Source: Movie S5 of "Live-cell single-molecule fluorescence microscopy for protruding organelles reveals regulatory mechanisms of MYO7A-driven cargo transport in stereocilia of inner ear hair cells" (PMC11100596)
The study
The authors use a dual-view light-sheet microscope (diSPIM) to film single molecules of unconventional myosins in stereocilia, the F-actin protrusions on the apical surface of hair cells, in cultured mouse vestibular epithelia.

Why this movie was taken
Full-length MYO7A is thought to fold back so that its tail inhibits its motor. This hair cell (mouse, P2) expresses HaloTag-MYO7A-RK/AA, with two missense mutations (p.R2127A, p.K2130A) meant to disable that inhibition. HaloTag is sparsely labelled with the dye JFX554 (0.3 nM), so that individual tagged proteins can appear as puncta; dye can also bleach or go dark. Single panel, shown with inverted contrast (dark = fluorescence). Single-plane time-lapse at 37°C, one frame per second, 100 ms exposure, clock 0 to 299 s. Any magenta circles were added by the authors to mark selected molecules. Scale bar 5 µm.

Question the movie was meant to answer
How do individual molecules of this MYO7A mutant behave in the stereocilia over time?

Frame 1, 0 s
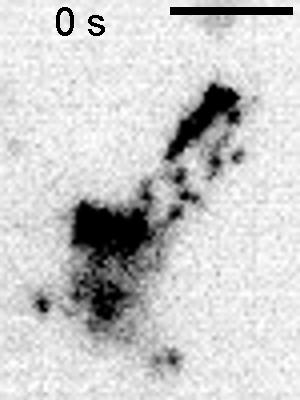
The hair cell is seen roughly side-on: its apex lies below, and the hair bundle projects away from it. Each stereocilium is a core of parallel F-actin with barbed ends at the tip, so a plus-end-directed myosin such as MYO7A can walk tipward. From other work, MYO7A sits at the upper tip-link density (PMC10982375). Whether it tensions the links is disputed: inner hair cells short of one isoform lower their resting channel opening (PMC7190839), but mature cells keep theirs with little MYO7A (PMC11725811). The purified full-length fly protein is a folded, inhibited monomer until a partner opens and pairs it (PMC7835385).

Which brake-free MYO7A this is remains uncertain. The file match says the RK/AA mutant, but companion movies do not follow that order and make a tailless motor paired by drug (Movie S3) more likely. Either should show whether a released motor walks, stays bound or only visits.

The motor is already concentrated in a dense pool 3–4 µm long in the outer bundle, as tipward accumulation would give, although one frame shows no movement. Discrete puncta, probably single or few molecules, lie between pool and apex. The apex pool, perhaps around the cuticular plate, and a weaker deep one are too crowded to resolve, so the sparse puncta are the ones to follow.

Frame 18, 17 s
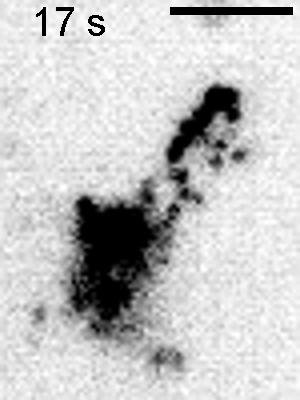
Most tagged MYO7A in the shaft region of the bundle holds its place over these 17 s, as if bound to F-actin or to anchored partners. Four or so puncta between the apex and the distal pool stay at nearly the same points along their stereocilia, shifting by no more than about 0.2 µm, whereas a freely diffusing protein would blur or vanish between frames. Slow walking remains possible: MYO7A is a slow motor in vitro, so one step series could fall within this margin. Farther out, puncta beside the distal pool brighten, fade and change neighbours without a traceable path, which fits brief binding, dye blinking or movement through the plane. The distal pool keeps its extent.

The cell-body protein is harder to judge. Its two pools reshape within seconds and largely merge by 17 s, but their signals rise and fall partly together with that of the bundle. Focus, illumination or display saturation could therefore produce much of this without any redistribution of protein.

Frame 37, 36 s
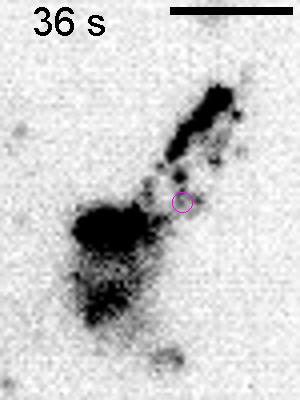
Some MYO7A molecules stay bound on the stereocilia for tens of seconds while close neighbours vanish. The strongest mid-shaft punctum holds its place throughout, as do one beside the distal pool and one on the side of the bundle nearer the apex. By contrast, a punctum in line with the mid-shaft one and about 0.7 µm closer to the apex is still present at 26 s and then largely disappears by 30 s without a visible run, so it either unbound or its dye bleached or went dark.

The authors circle a faint spot from 35 s, about 0.3 µm basal to that lost position. It might be a newly arrived molecule, or one that stepped up from the punctum nearer the apex, seen until 33 s and now faded there, but two frames cannot establish a track. No clear tipward run is visible yet, and the distal pool keeps its extent.

The two cell-body pools merge at 26 s and separate again, as focus or signal fluctuation could produce.

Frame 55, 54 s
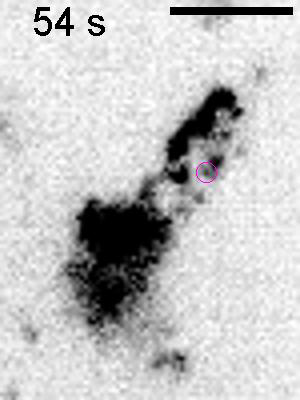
The marked MYO7A molecule now appears to travel tipward, though its fast and slow phases need different explanations. The authors' mark moves about 1.6 µm along the stereocilia, of which about 0.9 µm comes in a single second, between 38 and 39 s. Such a leap is far beyond MYO7A stepping, since paired human motors walk at about 11 nm/s in vitro (PMC10982375). It is probably diffusion, carriage by something faster, or a second molecule binding ahead. From 39 s a spot persists at the new place and creeps about 0.4 µm tipward by 54 s, near 25 nm/s and without clear reversal, which slow motor stepping could give. Its signal flickers, strong at 44 and again at 48 s and weak between, so dye fluctuation or a second molecule contributes.

It now sits about 0.6 µm basal to the persistent punctum beside the distal pool. That punctum and the mid-shaft one barely move, so bundle drift cannot explain the shift, and releasing the brake does not set every bound molecule walking.

At 51 s a punctum appears on the bundle's axis about 1.5 µm beyond the distal pool and remains. That dense pool therefore may not mark the outermost stereociliary tips, although the farther site could be the kinocilium.

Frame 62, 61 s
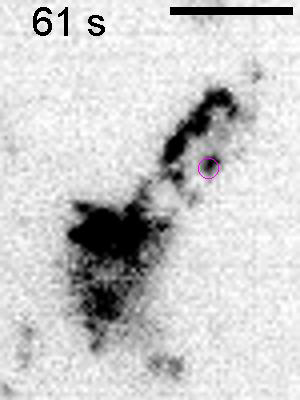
The tracked MYO7A molecule moves little farther, and its identity now becomes uncertain. Its marked position advances about 0.2 µm at 56 s and then stays put through 61 s, so this looks like a small step or localisation jitter followed by a pause, rather than a steady walk. The faint molecule and the persistent punctum beside the distal pool are still separate at 60 s, but by 61 s one strong spot occupies the site. The two molecules may have come within the resolution limit, or the tracked one may have gone dark while its neighbour took over the mark. The second is plausible because the neighbour shifts by about 0.2 µm between 58 and 59 s, and nearby puncta and the distal pool also shift sideways, so the bundle or the tissue moved.

The long-lived mid-shaft punctum dips only modestly, by about a tenth at 61 s. The apex pool drops by a similar fraction over these seconds, so a focus or signal change explains this without unbinding or bleaching.

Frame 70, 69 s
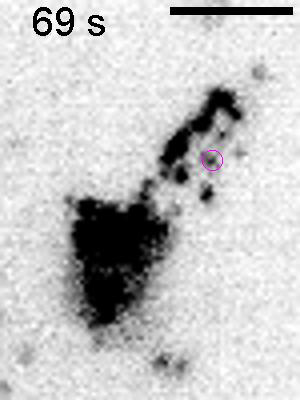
The marked MYO7A molecule stays bound and edges tipward, with no long jump. The authors' mark advances in small increments, about 0.35 µm over 8 s (near 45 nm/s), but the spot's own centre shifts only about 0.2 µm or less. Slow motor stepping is plausible, though not separable from local stereocilium motion or localisation error. The spot weakens at 65 s, recovers by 68 s and dims again at 69 s, so its identity stays uncertain.

On the side of the bundle nearer the apex, a punctum that has kept its place since the start fluctuates and gives way at 64 s to a stronger spot about 0.3 µm away, which is still there at 69 s. It may be the same molecule shifting with its stereocilium or rebinding, or a second molecule landing beside it. A long-distance arrival is not needed, and no approach path is visible. A transient spot between this site and the mark at 63–65 s could be a brief visitor.

The mid-shaft punctum and both cell-body pools strengthen again, which favours focus or signal fluctuation over bleaching or unbinding.

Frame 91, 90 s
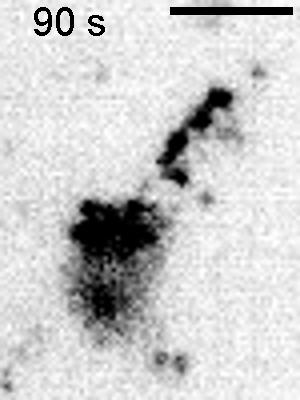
The authors stop marking the MYO7A molecule after 75 s, but this does not mean the site is empty. A strong spot remains there from 76 to 83 s, wandering by roughly 0.2–0.3 µm, partly sideways, and is no longer distinct by 86 s. This looks like a bound molecule, probably the long-lived neighbour, and supports the idea that the tracked molecule merged with it or went dark. It disappears without a visible run to the tip, so unbinding, bleaching or a dark dye state all fit. A spot then shows briefly on its basal side at 88–89 s and is gone at 90 s, as short rebinding would give.

The main event is a loss across the bundle. Its signal falls by about a fifth between 85 and 87 s and has not recovered by 90 s; the distal pool narrows and breaks into clumps. Independent bleaching would be more gradual, and the cell-body pools dip at the same time, so a tilt or focus change probably contributes. What remains of the pool stays in place, consistent with bound protein. The side punctum and the mid-shaft one persist, whereas a punctum just above the apex fades by 86–90 s.

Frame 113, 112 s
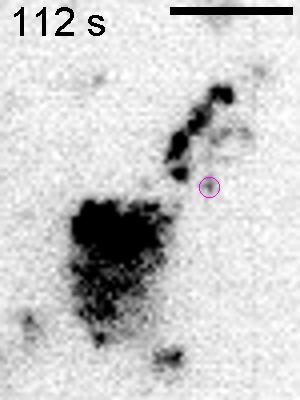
The newly marked MYO7A molecule moves tipward for a few seconds and then slips back, which fits diffusion or successive binding better than steady walking. The punctum to the side of the strong mid-shaft one, probably the same long-lived side site, stays near its place until 102 s and is gone at 103 s. At 105 s a spot lies about 1 µm tipward of it, and by 107 s, when the authors first circle a molecule, the spot is about 0.6 µm basal to that. Its mark then advances about 0.4 µm by 111 s, near 100 nm/s, and falls back about 0.5 µm within one second at 112 s. The mid-shaft punctum barely moves, so bundle motion cannot explain this. A single molecule sliding along the stereocilium or its membrane would give such reversals; so would different molecules binding in turn. The short advance alone would have looked like a motor run, which shows how little a few seconds of tipward motion prove.

The mid-shaft punctum and the remaining distal pool persist, so stable binding coexists with these brief visits. The deep cell-body pool recovers by 94 s, so bleaching does not explain its dimming; focus or signal fluctuation does better.

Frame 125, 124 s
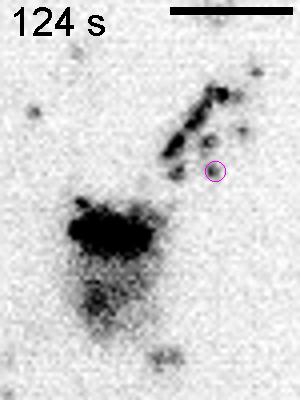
The marked MYO7A molecule moves back and forth before settling, which fits diffusion or brief rebinding better than continuous walking toward the F-actin barbed ends. Its mark jumps about 0.6 µm tipward between 112 and 113 s and reaches about 0.8 µm by 116 s, falls back about 0.4 µm in the next second, regains about 0.25 µm by 119 s, then stays nearly still through 124 s. The net shift since 112 s is about 0.7 µm tipward, most of it made in that first second, faster than MYO7A can step. The mid-shaft punctum holds its position during these swings, so bundle motion does not explain them, though misassigned neighbouring molecules could. The final pause may reflect capture by actin or an anchored partner.

Another molecule or small group beside the distal pool becomes more distinct from 116 s and stays near its site, consistent with binding. The mid-shaft punctum weakens from 122 s and is faint at 124 s, but the cell-body pools also contract by 124 s, so focus could contribute alongside unbinding or bleaching.

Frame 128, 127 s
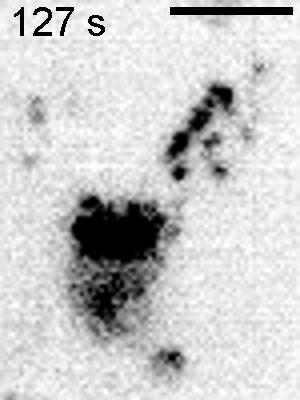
The once-marked MYO7A molecule probably remains bound after the authors stop following it. Its circle slips about 0.1 µm basally at 125 s and is gone by 126 s, yet a spot persists at the site and is strong again at 127 s. That spot ends about 0.25 µm from its 124 s position, mostly sideways, but the distal pool, cell-body pools and a patch outside the cell shift the same way by roughly 0.1–0.2 µm. Tissue motion therefore explains most of it, and no tipward walking is evident. Continued retention fits the capture I suggested, though a second molecule could have bound there.

The mid-shaft punctum recovers from 125 s, and the cell-body pools expand again by 127 s, which favours focus or signal fluctuation over loss of its molecules. The punctum beside the distal pool also stays, while fainter spots farther out dim, consistent with briefer binding or a dark dye state.

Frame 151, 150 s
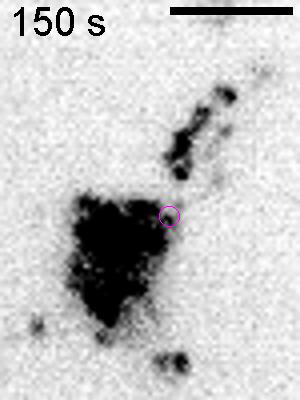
Tagged MYO7A thins out along the sides of the bundle while a new candidate molecule is marked at its base. The two puncta to the side of the main line, one of them the molecule I suggested had been captured, hold their places until about 141 s; the basal one is lost by 144 s and the other by 146 s. Neither makes a visible run, so any capture was temporary, or their dyes bleached or went dark. The mid-shaft punctum persists. The already reduced distal pool thins further between its tip and its basal part, most clearly after 140 s, while both ends persist, perhaps because binding is strongest there. The far punctum beyond the pool also remains.

The cell-body pools spread toward each other as the bundle signal drops, so uniform dimming cannot explain the loss, but a tilt or focus shift could.

At 150 s the authors circle a spot at the apex edge, where stereocilia probably insert. A small spot lay close by at 146, 148 and 149 s. If it is the same molecule, it has yet to move tipward.

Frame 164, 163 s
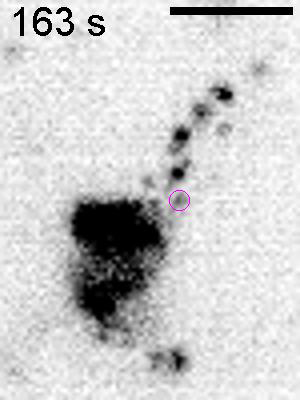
MYO7A now makes its most convincing motor-like run so far. The marked molecule hardly moves until 152 s, then its mark advances tipward in small increments to 163 s, with no clear reversal. It gains about 0.8 µm, averaging near 70 nm/s, and leaves the apex edge for the lower shaft; the spot itself makes part of this in hops of about 0.2–0.4 µm. The mid-shaft punctum shifts only about 0.1 µm, mostly sideways, so bundle motion cannot explain this. An active motor, probably working as a pair, stepping toward F-actin barbed ends fits best, although slow biased drift remains possible. The mean speed is several times the roughly 11 nm/s of paired human MYO7A in vitro, but within the 0.19 µm/s reported for filament sliding (PMC10982375); warmth could help. Its start against the dense apex pool, where other puncta lie along the same path, is the weakest part of the track.

By contrast, a faint spot near the bundle base on the other side shifts back and forth without net progress, as diffusion or successive binding would give.

The distal pool breaks into separate puncta that stay near their sites, so discrete anchoring may hold the survivors while others unbind or bleach. The cell-body pools also contract, so focus may contribute.

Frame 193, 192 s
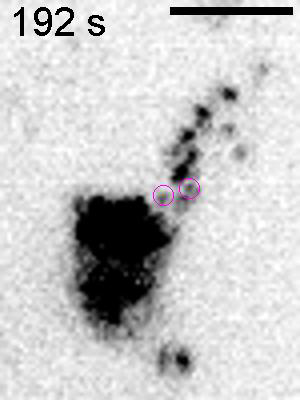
The marked MYO7A molecule keeps gaining ground tipward, but far more slowly than before. Its mark advances about 0.6 µm over 29 s, in small increments with pauses. The bundle and a patch outside the cell drift sideways by 0.1–0.2 µm, leaving roughly 0.5 µm of progress, near 20 nm/s. That pace is easier to reconcile with MYO7A stepping, and the lack of clear reversal favours a motor over diffusion. Identity is less secure: the spot is barely detectable at 165–168 s, and a much stronger signal appears at the site at 169 s and lags basally as the mark moves on, so a second molecule probably bound there.

Another candidate, marked from 174 s at the apex edge, creeps about 0.4 µm tipward by 189 s and then stops, partly with the drift, so a second run is only tentative.

The mid-shaft and distal puncta hold their sites, and a side punctum present from about 175 s stays put, so bound molecules coexist with moving ones. Faint spots beside the mid-shaft appear progressively tipward until 178 s, but the last site was already occupied, so successive binding could explain them.

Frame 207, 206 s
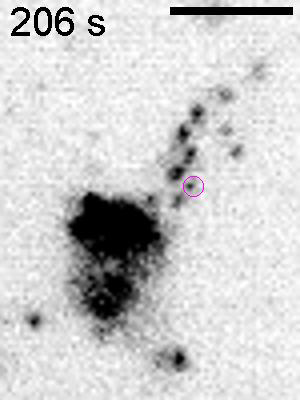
The marked MYO7A molecule in the lower shaft advances once, then pauses. Its mark gains about 0.2 µm tipward by 194 s and stays put through 206 s, with no clear reversal. By the end the bundle has drifted sideways by about 0.2 µm and the spot sits off-centre in its circle, so any further progress is within localisation error. A stalled motor still gripping F-actin fits, as does capture by an anchored partner. The second molecule just basal to it, strongest at 197 s, stays behind, so the two do not travel together.

The candidate at the apex edge holds its place until 200 s, then its mark gains about 0.2 µm tipward by 202 s as the spot dims, and it is unmarked at 203 s. One short advance lends its tentative run little support; it may have unbound or gone dark.

The mid-shaft and distal puncta keep their spacing, moving only with the bundle. The deep cell-body pool dims by 204–206 s while a spot outside the cell strengthens, favouring a focus shift over bleaching.

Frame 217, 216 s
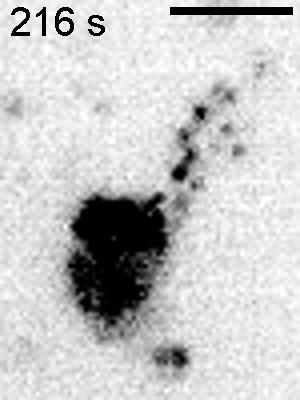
The marked MYO7A molecule is still stalled in the lower shaft. Its mark gains only about 0.1 µm by 211 s and is gone by 213 s, yet a weak spot remains near the site at 216 s. That spot has shifted mostly sideways since 206 s, and neighbouring puncta drift by up to about 0.15 µm, so any remaining advance is within localisation error. The earlier run has therefore given way to a pause, consistent with a motor holding F-actin without stepping or capture by an anchored partner. The second molecule just basal to it becomes faint and diffuse, probably by unbinding, a dark dye state or leaving focus.

The mid-shaft and distal puncta keep their spacing, so stable retention still dominates the bundle. At the apex edge, signal extends toward the bundle base from 213 s and is strong at 216 s. More protein could be gathering at stereocilia insertions, but no molecule can be followed out of it. The deep cell-body pool swells at the same time while a spot outside the cell disappears, so a focus change is at least as likely.

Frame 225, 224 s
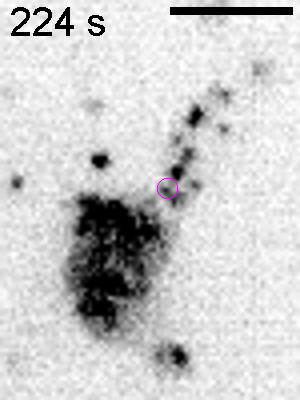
A new MYO7A candidate leaves the apex edge, the kind of exit I could not follow before. The signal extending from the apex toward the bundle base recedes, leaving a small spot that the authors circle from 218 s. Its mark gains about 0.3 µm tipward by 222 s, then barely 0.1 µm more by 224 s. The spot's own centre also shifts about 0.2–0.3 µm, nearly all of it by 220 s, while the mid-shaft punctum shows no matching advance, so bundle drift does not explain the exit. A motor engaging F-actin near the stereocilium's insertion fits, yet the spot weakens at 219 s and again at 223 s, and the advance is too short to exclude diffusion or a second molecule.

The earlier runner remains at its stalled site. Its basal neighbour becomes distinct again, making a dark dye state or focus likelier than unbinding. A side punctum vanishes after 221 s without a run, while mid-shaft and distal puncta persist. Both cell-body pools thin by 224 s, so focus may contribute.

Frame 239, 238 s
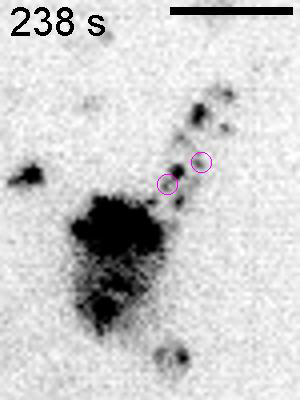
A MYO7A molecule makes another motor-like run, and it starts from the site where the earlier runner had stalled. The spot there holds still until 229 s; at 230 s the authors mark one only about 0.1 µm away, and the mark advances about 0.75 µm tipward along the side of the bundle by 238 s (near 95 nm/s). The simplest reading is that the stalled motor resumed. However, the spot itself makes most of its progress in one shift of about 0.5 µm between 232 and 234 s, when signal lies at both the old and the new place, and a faint punctum stays behind at the starting site. A relay between two molecules, or a brief slide before rebinding, therefore competes with stepping, and the mean speed is well above that of paired MYO7A in vitro. Neighbouring puncta barely shift, so bundle motion is not the cause.

The apex-edge candidate gains only about 0.2 µm, slips back once at 231 s and fluctuates in signal, so it is essentially paused. The main distal puncta stay bound, but the outermost, on the bundle's axis beyond the rest, is lost by 229 s without a visible run.

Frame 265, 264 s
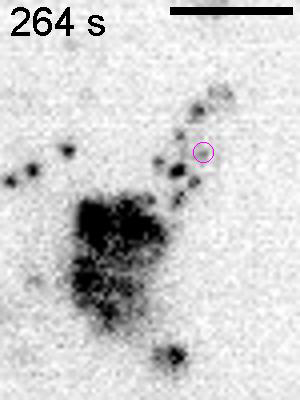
Both marked MYO7A molecules gain ground tipward, but at different paces. The apex-edge candidate, paused until now, advances about 0.5 µm between 239 and 246 s, near 70 nm/s, and reaches the mid-shaft punctum. The two can no longer be resolved and the mark is gone by 251 s, so whether the molecule stopped, unbound or went dark is unknown. The side runner slows sharply, gaining about 0.4 µm over 26 s (near 15 nm/s) in small increments separated by pauses. The mid-shaft punctum barely moves, so bundle drift cannot explain either advance. Intermittent motor stepping fits best, though the runner is faint. The site it left stays occupied by a punctum throughout, so at least two molecules have used this stretch of the bundle and relay between them at the start of the run remains possible.

Among anchored molecules, one beside the distal pool holds its site until 259 s, then vanishes within a second without a run, as bleaching or unbinding of one molecule would look, while another becomes visible beside the mid-shaft by 264 s. The apex pool also breaks up, so focus or bleaching may contribute to the losses.

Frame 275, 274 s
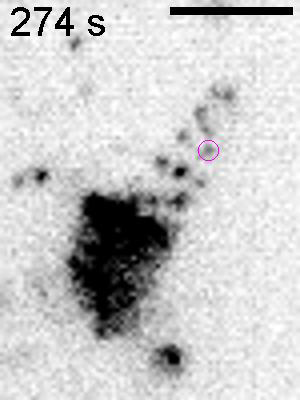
The side-running MYO7A molecule has nearly stalled. Its mark holds until 269 s, gains roughly 0.15 µm tipward by 271 s, then shifts mainly sideways by 274 s. The mid-shaft punctum and its neighbours drift sideways by about 0.1 µm, so only one small advance remains, close to localisation error. A motor gripping F-actin between bouts of stepping fits, as does capture by an anchored partner. The spot stays visible, so loss of the molecule does not explain the stall. The punctum on its earlier path stays behind and weakens, showing no further relay.

The mid-shaft punctum and the one near the bundle base stay bound. The distal punctum dims and appears elongated by 274 s, perhaps because another molecule lies just basal to it.

The apex pool re-forms by 266 s and the deep pool strengthens by 272–274 s, so the apex breakup I noted was signal or focus fluctuation, not bleaching.

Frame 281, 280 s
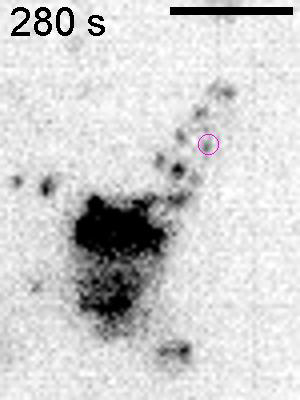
The side-running MYO7A molecule probably advances again after its near-stall. Its mark barely moves until 278 s, jumps roughly 0.25 µm tipward by 279 s and then holds. The spot itself ends only about 0.1 µm tipward of its 274 s position, sitting slightly basal in its circle, and the mid-shaft punctum drifts by up to 0.1 µm, so true progress is close to localisation error. A short burst of motor stepping fits the earlier stop-and-go pattern, but a brief slip along the stereocilium fits too.

The faint punctum left on its earlier path dims and spreads without following, while the mid-shaft and other main-line puncta stay bound. The distal punctum looks compact again by 277 s, so the basal companion I suspected was brief, dark or out of focus.

Off to the other side of the bundle, a spot shifts about 0.4 µm between 276 and 277 s while its neighbour stays, too fast for MYO7A stepping; diffusion or a second molecule is likelier.

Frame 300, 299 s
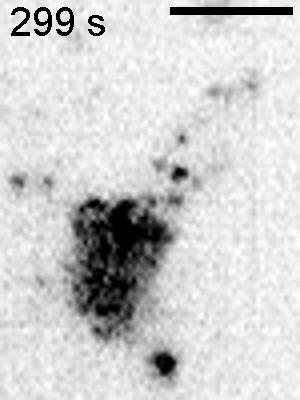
The side-running MYO7A molecule keeps edging tipward in bursts until almost the end. Its mark holds until about 289 s, then moves about 0.4 µm tipward by 297 s and is still there at 298 s (about 20 nm/s since 280 s). The spot, dim at 286 s, strengthens as it advances, and the mid-shaft punctum shows no matching tipward shift, so bundle motion cannot explain the gain. Slow motor stepping with pauses fits best. The spot is absent in the last frame, at 299 s, but one missing second cannot separate unbinding or bleaching from a dark dye state or focus.

The mid-shaft punctum remains strong, and the next main-line punctum beyond it also persists to the end. A more distal one fades from 281 s without a visible run. Distal signal extends about 1 µm outward from 290 s, through movement or new binding that I cannot separate.

Over the movie, tagged MYO7A shows occasional, intermittent tipward runs alongside long retention and brief binding. Without an inhibited MYO7A here, the effect of releasing the brake cannot be judged.

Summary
MYO7A freed of autoinhibition could walk along stereociliary F-actin toward the barbed ends at the tips, or be held by actin or anchored partners. At 0 s, dense pools filled the cell apex and the distal bundle, with sparse puncta between them. Most puncta stayed put, and the mid-shaft site remained occupied through 299 s. Other molecules appeared and vanished without visible runs, and one mark, at 107–124 s, moved back and forth as diffusion or rebinding would.

The clearest tipward run left the apex edge at about 152 s, averaged about 70 nm/s to 163 s, then slowed to near 20 nm/s and stalled by 194 s. A spot at that stalled site then gave rise to a side run at 230 s, perhaps the same motor resuming, which advanced intermittently until 298 s. A third candidate left the apex edge at 218 s and reached the mid-shaft by 246 s. Meanwhile the bundle lost about a fifth of its signal abruptly at 85–87 s and faded further to scattered puncta.

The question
The movie answers this partly. Individual molecules mix long retention, brief binding and stop-and-go movement toward the tips. The best motor-like evidence is at 152–194 s and the slow phase at 238–298 s, where marks advance with little reversal while the mid-shaft punctum barely follows; 239–246 s and the slow creep at 39–58 s add support. The leap at 38–39 s, the reversals at 107–118 s and the 0.5 µm shift at 232–234 s are too fast for stepping. No marked molecule was followed from base to tip. Motility is probable, not proven.

The construct is also uncertain. The companion movies' contents do not follow their file numbers and suggest that this one shows the drug-paired, tailless MYO7A motor (Movie S3) rather than RK/AA. If so, it shows that paired MYO7A motors can move, not that the mutations released full-length protein, and tail-bound partners could not explain the anchoring.

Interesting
1. The mid-shaft site stays occupied at 0, 69, 150, 224 and 299 s. It could be an anchored cluster or a docking site where molecules exchange. Occupancy is clear, but the mechanism is uncertain. Two-colour sparse labelling would reveal exchange.

2. Two runs start faster and then slow: about 70 to 20 nm/s (152–192 s) and 95 to 15 nm/s (230–264 s). The slow phases approach the roughly 11 nm/s of paired human MYO7A in vitro, while the fast ones are nearer filament-sliding speed, 0.19 µm/s (PMC10982375). Load, capture or crowding could slow a motor, but the second fast phase includes a hop that suggests sliding or relay. Confidence is low to moderate. Many automated tracks, compared with a motor-dead mutant, would test it.

3. The bundle's signal roughly halves by 180 s while the cell body stays well labelled. In a companion movie with fixed marks, apparently the stably bound actin control, bundle signal falls by about 40% over the same time. Dye loss from bound molecules could therefore explain much of the decline, though saturation hides early loss and the sudden drop points to tilt or focus. Volumetric imaging at several light doses would separate these from unbinding.

